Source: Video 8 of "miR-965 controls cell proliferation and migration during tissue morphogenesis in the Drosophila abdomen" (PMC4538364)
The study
The authors film living Drosophila pupae to follow histoblasts, the small diploid cells that form the adult abdominal epidermis and lie among large polyploid larval epidermal cells. Histoblasts are arrested in G2 in the larva and begin dividing at pupariation. The study tests the roles of miR-965 and of candidate target genes, including string (cdc25), which activates cyclin/CDK to start mitosis.

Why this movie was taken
To examine the early division phase when String is overexpressed in histoblasts of an otherwise normal animal. Genotype: esg-GAL4, UAS-nuclear GFP/UAS-stg. Green is nuclear GFP driven by esg-GAL4, a histoblast marker. The single panel shows the anterior (ADHN, upper) and posterior (PDHN, lower) dorsal histoblast nests; A and P mark anterior and posterior. The pupa was collected at 0 h after puparium formation (white prepupa). The printed clock (h:min:s) runs from 00:00:00 to 09:10:00 over 56 frames, about 10 min apart. Scale bar 50 µm.

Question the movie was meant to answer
How do the histoblasts in the two nests behave during the early division phase when String is overexpressed, in division timing, cell size, cell number and survival?

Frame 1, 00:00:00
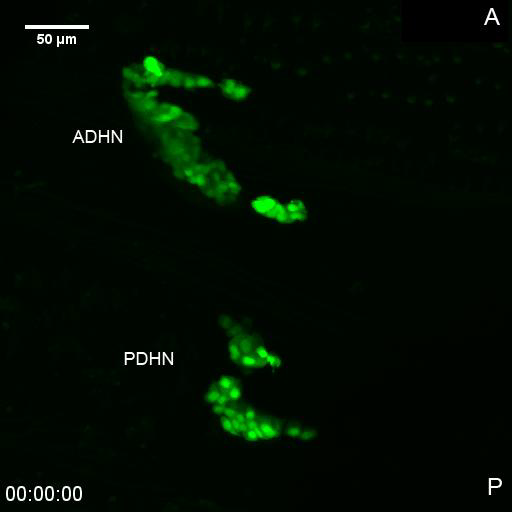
The abdominal histoblasts sit as small diploid islands within a sheet of large polyploid larval epidermal cells, which they later replace to build the adult epidermis. In normal animals they grow through larval life without dividing and stop in G2. At pupariation, String removes inhibitory phosphates from Cdk1, and the stored growth is spent on rapid, reductive divisions: cells multiply while each gets smaller. Here esg-GAL4 drives String in the histoblasts themselves, testing what happens when this brake is overridden. In earlier work, String overexpression was enough to make histoblasts divide prematurely in the larva (PMC2672598), so these cells probably entered mitosis before accumulating their normal mass.

The nests already look abnormal at time zero. A wild-type anterior nest has about 18 cells and a posterior nest about five (PMC2672598), and in the control movie the ADHN starts with large, well-spaced nuclei about 8 µm across. Here the PDHN holds some two dozen small, crowded GFP nuclei in two clusters, and the posterior part and anterior edge of the ADHN are also packed with small nuclei about 6 µm across, consistent with divisions before filming. Only the middle of the ADHN is diffuse, without resolvable nuclei, and compact, very bright bodies sit at its anterior corner and in a detached end group. The diffuse GFP could mean mitotic cells with open nuclear envelopes, damaged cells or defocus; the bright bodies may be dying cells or tight clusters. One frame cannot decide.

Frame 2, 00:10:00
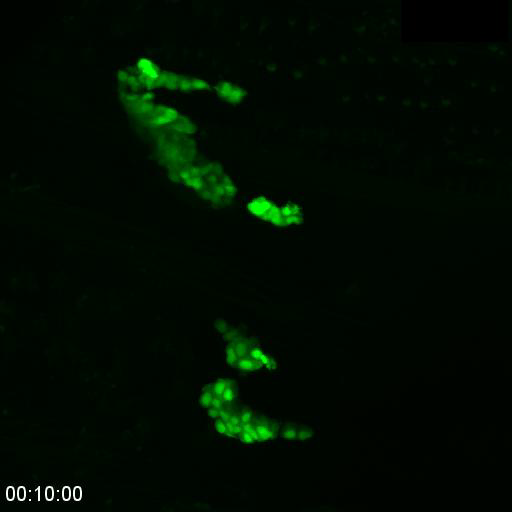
The histoblasts hold their state over these ten minutes, with no unambiguous division or death in either nest. Both nests shift together with the faint surrounding nuclei, so this is movement of the whole animal or stage, not histoblast migration.

In the middle of the ADHN, the same broad, elongated profiles keep their diffuse GFP. Nuclear GFP spreads through the cell while the envelope is permeable in mitosis, but ten minutes is too short to exclude this: in the control movie a patch of dividing cells can stay pale for up to about 40 minutes, because neighbours divide slightly out of step. Overlapping or out-of-focus cells, or cells with poor nuclear retention, remain possible. At the ADHN's anterior corner, small round nuclei are easier to resolve. They could be re-importing GFP after mitosis, but PDHN nuclei sharpen too, so a focus change is the simpler explanation.

The very bright bodies barely change shape, so they are not visibly fragmenting. The PDHN remains crowded with small nuclei, still consistent with String having driven divisions before filming.

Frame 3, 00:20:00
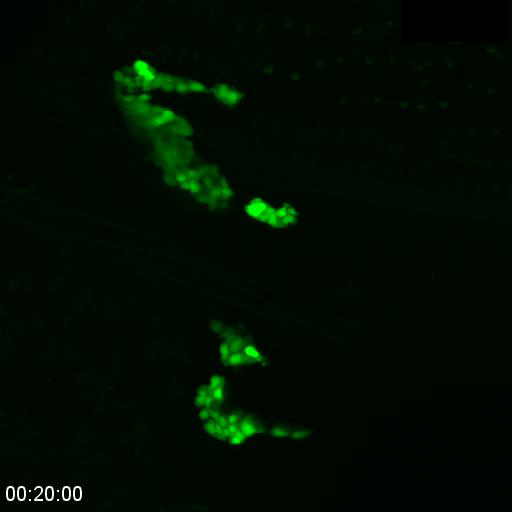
The PDHN changes shape in this interval, while its cells show no clear division. The main mass of its lower cluster shifts further than the ADHN does, yet the tip of its trailing strand stays almost in place. The two strand nuclei lengthen along the same axis and remain two, so they look stretched rather than mitotic. Body-wall muscle contraction, still possible in a prepupa, is a likely cause. Active histoblast crawling is less likely, since other work places their spreading much later.

At the posterior edge of the upper PDHN cluster, a chain of bright granules becomes one compact, bright oval with a reduced, faint tail. A dying cell condensing while neighbours clear its fragments would fit, but so would rounding or fragments overlapping as the tissue deforms.

The ADHN keeps its diffuse middle region, now for 20 minutes, which is still within the time a mitotic patch stays pale in the control movie. So far, String overexpression is not producing a visible burst of divisions.

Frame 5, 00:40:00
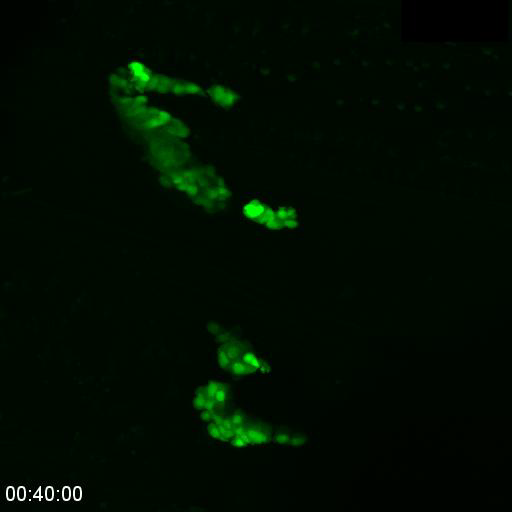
The PDHN relaxes over these twenty minutes, largely undoing its earlier stretch, and its cells again show no clear division. The lower cluster's trailing strand shortens toward the main mass, and its two nuclei become rounder and closer together while remaining two. That recoil fits passive, elastic deformation, probably from body-wall muscle, better than migration or mitosis.

In the upper cluster, the very bright oval lengthens again and granules reappear distinctly at its tip. This weakens my earlier suggestion that neighbours were clearing fragments: the granules were more likely overlapping or out of focus. They could still be debris from a cell that died earlier, but I see no new death.

The ADHN keeps its broad, diffuse middle profiles at 40 minutes, reaching the longest that a pale mitotic patch lasts in the control movie, though a mitotic arrest is not excluded. The small PDHN nuclei also persist without a visible round of division. Since wild-type histoblasts take about 2.5 hours per early cycle (PMC2672598), 40 minutes is too short to say whether forced String speeds or slows cycling.

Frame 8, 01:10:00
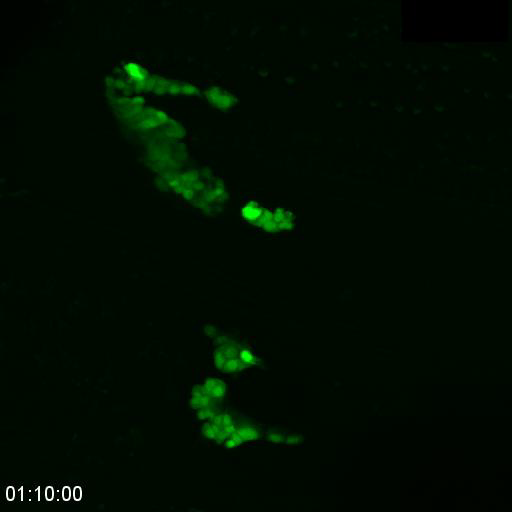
The posterior nest is being pulled and released repeatedly, while its cells neither divide nor die visibly. The lower cluster draws away from its trailing strand, returns, then draws away again, and the strand's two nuclei lengthen and shorten with it but stay two. This reversibility strengthens passive strain, probably from body-wall muscle, over crawling or mitosis.

The very bright oval in the upper PDHN cluster follows the same rhythm: it rounds up with a faint tail when the nest is stretched, and its granules reappear when the nest relaxes. The granules are therefore persistent, probably old debris or small fragments moving in and out of view, rather than being cleared by neighbours.

The ADHN keeps its diffuse middle and bright bodies at 70 minutes, longer than a pale mitotic patch lasts in the control movie, so an ordinary round of mitosis there is now unlikely. By this time the control ADHN has patches of cells in their first division, whereas neither nest here shows one. Because an early cycle lasts about 2.5 hours in other work (PMC2672598), this shows only that no division burst has begun.

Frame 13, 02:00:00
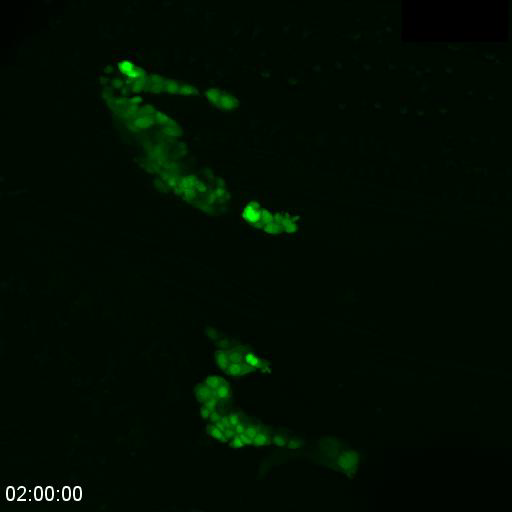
The posterior nest settles into its relaxed shape over these fifty minutes, still without a clear division. The lower cluster extends back toward its trailing strand, closing the gap, and the strand's two nuclei round up and stay two. Crowded nuclei become easier to distinguish as the tissue spreads, so more visible outlines need not mean more cells. The bright oval in the upper PDHN cluster again extends into granules, which then persist for at least half an hour; they look like uncleared debris rather than a fresh death.

A faint, blurred group of GFP-positive cells also slides in beside the posterior nest within twenty minutes, while the histoblasts barely move. It is probably an internal tissue with esg-GAL4 activity, perhaps gut or salivary gland, shifting beneath the epidermis with body movements; it should not be counted as nest growth or migration.

The ADHN keeps its diffuse middle and bright bodies at two hours, making a prolonged abnormal state or poor optical separation likelier than ordinary mitosis.

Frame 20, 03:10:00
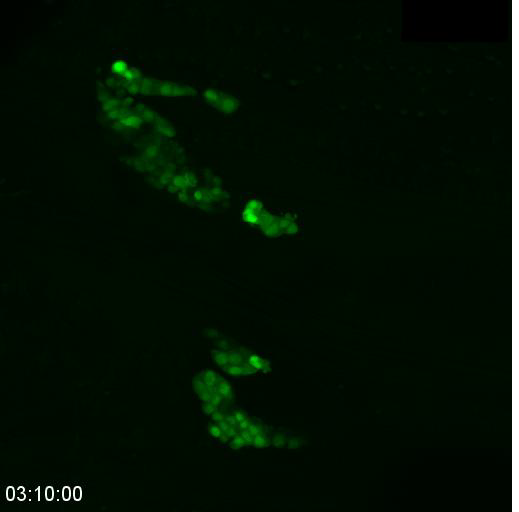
The ADHN opens up gradually over these seventy minutes. Its diffuse middle dims and a darker gap appears between its anterior and posterior parts, while small separate nuclei become easier to see on either side. Cells that had overlapped are probably spreading or coming into focus, which favours poor optical separation over mitotic arrest. Cell loss could also thin the middle, but I see no cell fragmenting there.

In the PDHN, the rounded anterior end of the lower cluster elongates. One cell there is already broad and pale by 02:10 to 02:20, and the neighbouring area becomes even around 02:50 to 03:00, before smaller nuclei begin to emerge at 03:10. Brief envelope permeability followed by GFP re-import would fit one or more mitoses: in the control movie, the same pale phase is followed by more, smaller nuclei. This is the best division candidate so far, but no daughter pair can be traced and a focus change could look similar. The rest of the nest keeps its crowded small nuclei, so there is no synchronous burst.

The blurred GFP-positive group shifts and is gone by 02:20, supporting a mobile internal tissue. The very bright bodies persist, so any dying cells are not being cleared quickly.

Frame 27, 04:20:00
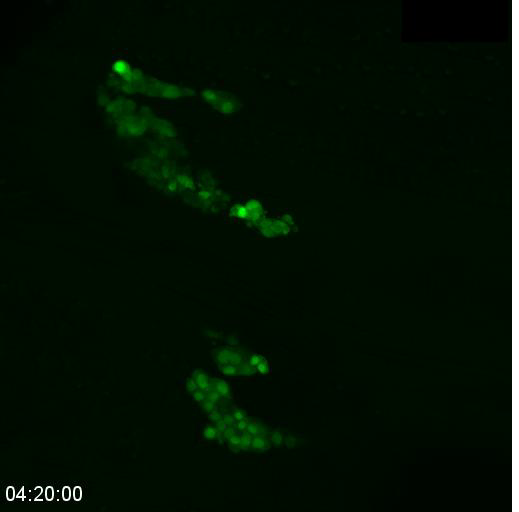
The ADHN's bright detached end group changes most, with signs of both cell breakdown and possible mitosis. Its fused lobes separate into rounded bodies by 03:40; one then becomes small and intensely bright, with fine granules spreading toward the main nest by 04:10. This fits apoptotic condensation and blebbing, perhaps because forced mitotic entry damaged cells, though GFP alone cannot identify the death pathway. The neighbouring mass is harder to read: its separate nuclei at 03:10 merge into one nearly uniform profile by 03:30, then it turns lumpy, with small granules at its edge, by 04:00 to 04:20. Dying cells would do this, but so would mitosis followed by GFP re-import into smaller daughters. The main ADHN loses sharp nuclei and dims, from either damage or defocus.

The PDHN shows less damage. At the anterior end of its lower cluster, distinct small round nuclei persist from 03:40, strengthening the case for one or more mitoses there, although no pairs can be traced. In the upper cluster, the bright oval elongates at 03:30, then stays as two similar bodies: possibly a division, but fragmentation of an already abnormal cell is equally plausible.

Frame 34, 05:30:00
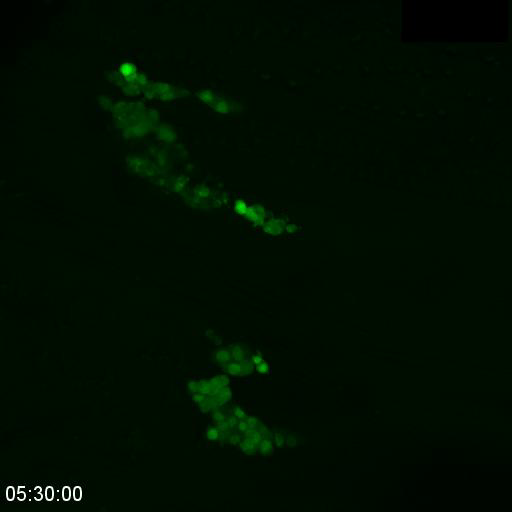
In the PDHN, two patches probably enter mitosis, while the ADHN deteriorates further. At the anterior end of the PDHN's lower cluster, separate nuclei at 04:40 give way to broader, paler profiles by 05:00, which are closely packed by 05:20 to 05:30. The posterior part of the same cluster pales at the same time or slightly earlier: most of its nuclei blend into an even area around 04:40 to 05:20, leaving two bright round nuclei at its edge. Small nuclei between the two patches stay distinct, so a focus change is less likely. Envelope permeability in adjacent cells would fit, about two hours after the earlier candidate mitosis, but daughters are not yet visible and swelling is possible. The upper cluster's bright pair stays two compact bodies, so its origin remains unresolved.

In the ADHN's detached end group, the mass resolves into several small round bodies by 04:50; the brightest separates from its neighbour by 05:00 and the rest becomes a narrower chain of unequal bodies by 05:30. They could be daughters of very small cells, fragments, or both. The posterior main nest dims and becomes speckled with fine granules, favouring breakdown there over defocus alone. Its anterior part instead loses its nuclei into a broad, even profile by 05:30, which mitosis, swelling or failing nuclear retention could all produce. The frames do not show whether String caused the damage.

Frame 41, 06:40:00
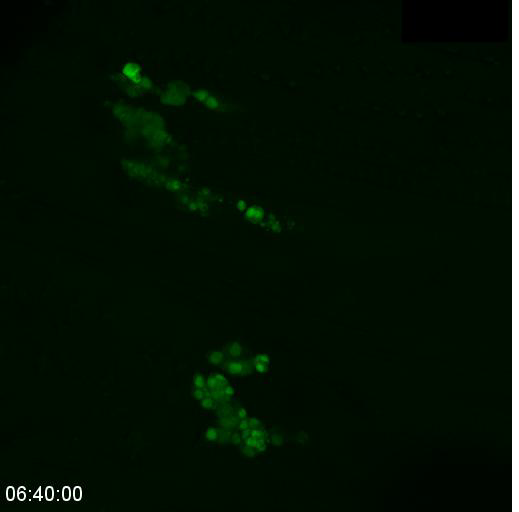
Two parts of the PDHN probably complete local divisions, while the ADHN's detached end group disintegrates. At the anterior end of the PDHN's lower cluster, the broad, packed profiles resolve progressively into small, round, separate nuclei by 06:20 to 06:40, as expected if daughters re-import GFP after mitosis. The pale phase lasted about an hour, rather longer than in a control patch, so the cells may have divided out of step. The posterior patch, also pale until about 06:00, resolves from 06:20 into a crowd of smaller bright nuclei, with a few fine granules that may mark some death. The cells between these groups turn pale by 06:40, perhaps the next to enter mitosis. I cannot trace daughter pairs, and the upper cluster's bright pair becomes multilobed, which could be division or fragmentation.

In the ADHN, the end group's brightest body shrinks, its far end crumbles into granules, and its total GFP falls from about a third to a sixth of the PDHN's, so the loss exceeds shared dimming and favours death. The anterior part of the main nest stays broad and smooth beyond an hour without daughter nuclei appearing, too long for an ordinary mitosis. Along the anterior edge, another group of nuclei becomes one broad, even profile by 06:20, consistent with either mitosis or swelling, and the bright corner body loses its smooth outline by 06:30 to 06:40. String is therefore not blocking division everywhere, but survival differs sharply between groups.

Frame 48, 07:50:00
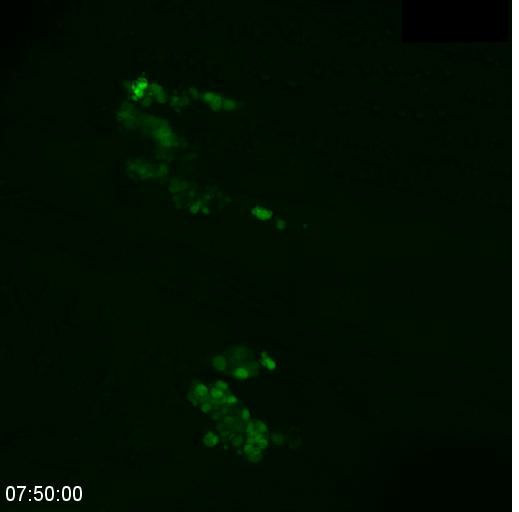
Cell death spreads in the ADHN. At its anterior corner, the very bright body becomes clearly lobed by 06:50, is a cluster of intense fragments by 07:00 and is smaller and more ragged by 07:50, as expected for apoptotic fragmentation. The broad, even profile on the anterior edge breaks up from 06:50 into small, dim, irregular pieces. Daughter nuclei re-importing GFP should look rounder and more uniform, so swelling before death now seems likelier than the mitosis I allowed earlier. The adjacent nuclear pair blurs together around 07:20 to 07:40 and emerges as about three bodies, which leaves division or fragmentation open. The anterior part of the main nest remains smooth, dim and without nuclei. In the detached end group, a small companion body fades and the far granules dwindle, so debris is probably being cleared, perhaps by neighbours or hemocytes.

The PDHN largely survives. Its lower cluster keeps small, round nuclei, and the pale middle zone shows small, dim nuclei by 07:40 to 07:50, consistent with the predicted mitoses, though no pairs can be traced. At that cluster's edge, one compact bright cell enlarges and pales from 07:10 and is round and nearly uniform by 07:40, as a cell rounding into mitosis would be. The upper cluster's bright multilobed body compacts, then splinters at 07:50, favouring fragmentation over division.

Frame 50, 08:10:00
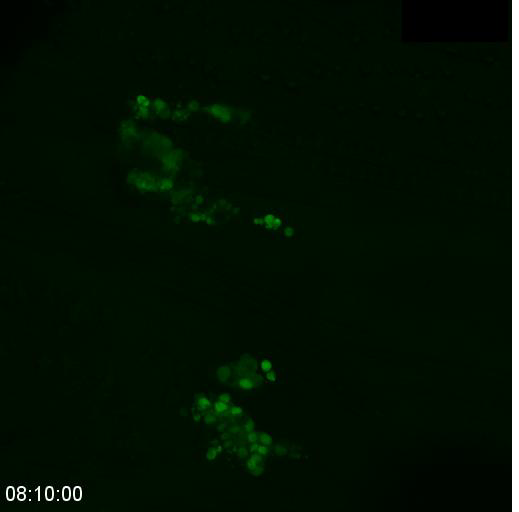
Cell breakdown continues in the ADHN. In its detached end group, the compact lobed body opens into a curved cluster by 08:00 and separates into unequal round bodies with a short string of granules by 08:10, as expected for apoptotic fragmentation; the farthest granule is no longer visible. At the anterior corner, the intense fragments dim and shrink to a smaller group. Neighbours or hemocytes may be clearing them, or GFP may be degrading or leaking out.

Most PDHN cells persist. In the middle of the lower cluster, small nuclei become easier to separate, further supporting GFP re-import after the candidate mitoses. At that cluster's edge, the cell that had rounded up becomes two or three small, unequal pieces by 08:00 to 08:10. Its earlier rounding favours mitosis, while the uneven pieces favour death; a division that failed could give both. In the upper cluster, one nucleus loses its outline and its GFP becomes diffuse by 08:00, consistent with mitosis or defocus, while the splintered bright body becomes two smooth, unequal round bodies. That reopens division as a possibility, although fragments rounding up remain likelier given the earlier breakup. Survival in the PDHN is therefore better, but probably not complete.

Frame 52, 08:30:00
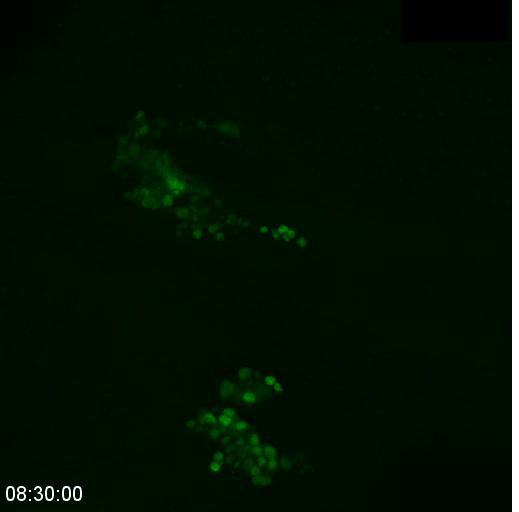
The whole abdomen shifts as the prepupa moves: both nests travel some 20 µm posteriorly from 07:50 to 08:30, mostly in these last twenty minutes. In other work, such body movements are strong after about 4 h APF (PMC8967408), so changes in focus and overlap are likely here. The PDHN continues to hold small, compact nuclei, more than two dozen of them resolvable. The unequal pieces at the lower cluster's edge resolve into two smooth, round bodies of more similar size by 08:30: division is at least as likely as death, although rounded fragments are possible. Beyond that cluster's anterior end, a few small, dim bodies trail outward, probably displaced cells or debris. In the upper cluster, a nucleus that had been diffuse reappears distinctly by 08:20, while the bright pair persists without further splintering.

The ADHN folds closer together, so that the gap between its anterior and posterior parts narrows, and a group of small round nuclei becomes clear in its posterior part: some anterior histoblasts survive. In the detached end group, the granule string gives way to one round body by 08:20, and the curved cluster becomes several small, smooth bodies. These could be apoptotic bodies rounding up, but some may be very small surviving cells, so fragmentation is less certain here. The group also moves away from the anterior nest, probably by tissue deformation. At the anterior edge, fragments and neighbouring cells dim together, favouring a focus or tilt change over selective clearance.

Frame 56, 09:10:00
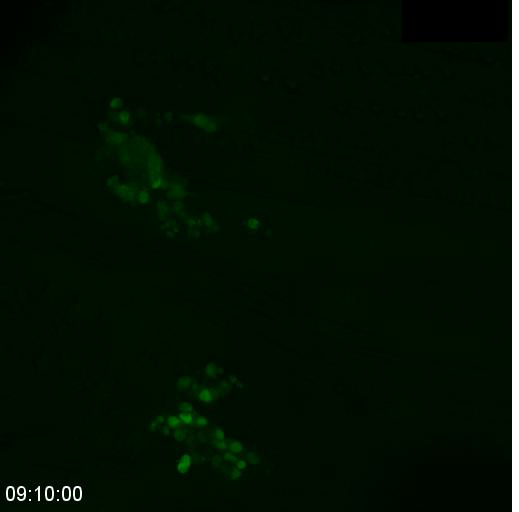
Loss of debris becomes the clearest event as the recording ends. In the ADHN's detached end group, the scattered bodies gather by 08:40, form one compact bright body with a companion by 08:50, then dim to a single body and a faint remnant by 09:10. Collection into a phagocyte, perhaps a hemocyte, would fit, although tissue movement could also stack the bodies; small surviving cells now look unlikely there. Some overall dimming is shared across both nests, but this group's GFP falls by about two thirds relative to the PDHN's.

In the PDHN's upper cluster, the bright pair shrinks to dim granules while neighbouring nuclei persist, making fragmentation much likelier than division. At the lower cluster's edge, the two bodies merge into one bright, bilobed mass, which weakens my case for separate daughters and suggests condensation. A string of small bodies stretches out from that cluster's anterior end as the nest lengthens. The middle nuclei also fade, from renewed mitosis, loss or defocus.

After nine hours, String-overexpressing histoblasts remain small. The PDHN covers about as much area as at the start despite its probable divisions, while the ADHN has shrunk and dimmed, where the control ADHN grows about one and a half times. Death therefore cancels or outweighs division. Dividing without enough stored growth probably compromises survival.

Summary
Abdominal histoblasts normally store growth during larval G2 arrest, then spend it on rapid reductive divisions once String activates Cdk1 at pupariation. Here esg-GAL4 forces String on, probably before filming: in other work this makes histoblasts divide in the larva (PMC2672598). At 00:00 both nests already hold many small, crowded nuclei, about 6 µm across against about 8 µm in the control ADHN, and the ADHN is broken into groups with a diffuse middle. For about two hours I saw no clear division or death; the PDHN was reversibly stretched, probably by body-wall muscle. Its lower cluster then showed candidate local mitoses at its anterior end around 02:10–03:30, at both ends around 04:40–06:40, and in its middle around 06:40–07:50, when nuclear GFP became broad and pale, then returned to small round nuclei. The ADHN deteriorated: its detached end group broke into smaller bodies from 03:40 and lost about half its relative GFP between 05:30 and 06:40, its anterior part became smooth and lost visible nuclei from about 05:30, its anterior corner fragmented by 07:00, and little of the end group was left by 09:10. A bright body in the upper PDHN cluster also dwindled to granules. Small nuclei survived in both nests. GFP dimmed overall and the abdomen shifted from about 08:00, so fading alone does not prove death.

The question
The movie answers this partly, with the study's control movie (same driver and reporter, also from 0 h) as the comparison. Small cell size is the firmest result: nuclei at 00:00 are already as small as control nuclei become after several hours of division, although GFP reports nuclei rather than cell volume. Division timing is abnormal: the control ADHN divides in waves from the first hour, about three by 08:00, whereas divisions here are local, unsynchronised and without traceable daughters, and the premature ones are inferred from the first frame. Cell number does not rise as it should: the control ADHN goes from about 15 to about 90 resolvable nuclei and expands about one and a half times, whereas here the ADHN shrinks and the PDHN keeps some two to three dozen. Survival is impaired, most clearly in the ADHN (04:10, 05:30–07:00, 09:10), while most of the PDHN persists. One animal, no earlier larval stages and no death marker limit this: the difference from control fits String as the cause, but the frames do not show how cells die.

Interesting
1. The ADHN and the isolated groups lose more than the main PDHN cluster: ADHN GFP falls from about 1.8 times to 0.9 times the PDHN's. Anterior cells may receive more String or fewer survival signals, or have less stored mass. I am moderately confident in the difference, though it comes from one animal. Caspase reporters, String measurements and p35 expression in several animals would test this.

2. Candidate PDHN mitoses at the anterior end recur about two to three hours apart, close to the 2.5-hour wild-type early cycle (PMC2672598). With String supplied, growth, Cyclin E stores or S phase may limit the cycle, or sisters may simply stay in step. My confidence is low to moderate. Histone-RFP and FUCCI imaging every one to two minutes, with added Cyclin E or growth drivers, would separate these.

3. The anterior ADHN loses its nuclear outlines and stays smooth for hours, whereas control patches pale for up to about 40 minutes and then show more nuclei. These cells may be arrested in mitosis, leaking GFP as they die, or out of focus. My confidence in the persistence is moderate, in the cause low. Phospho-histone H3 and lamin markers, or a deeper z-stack, would decide.

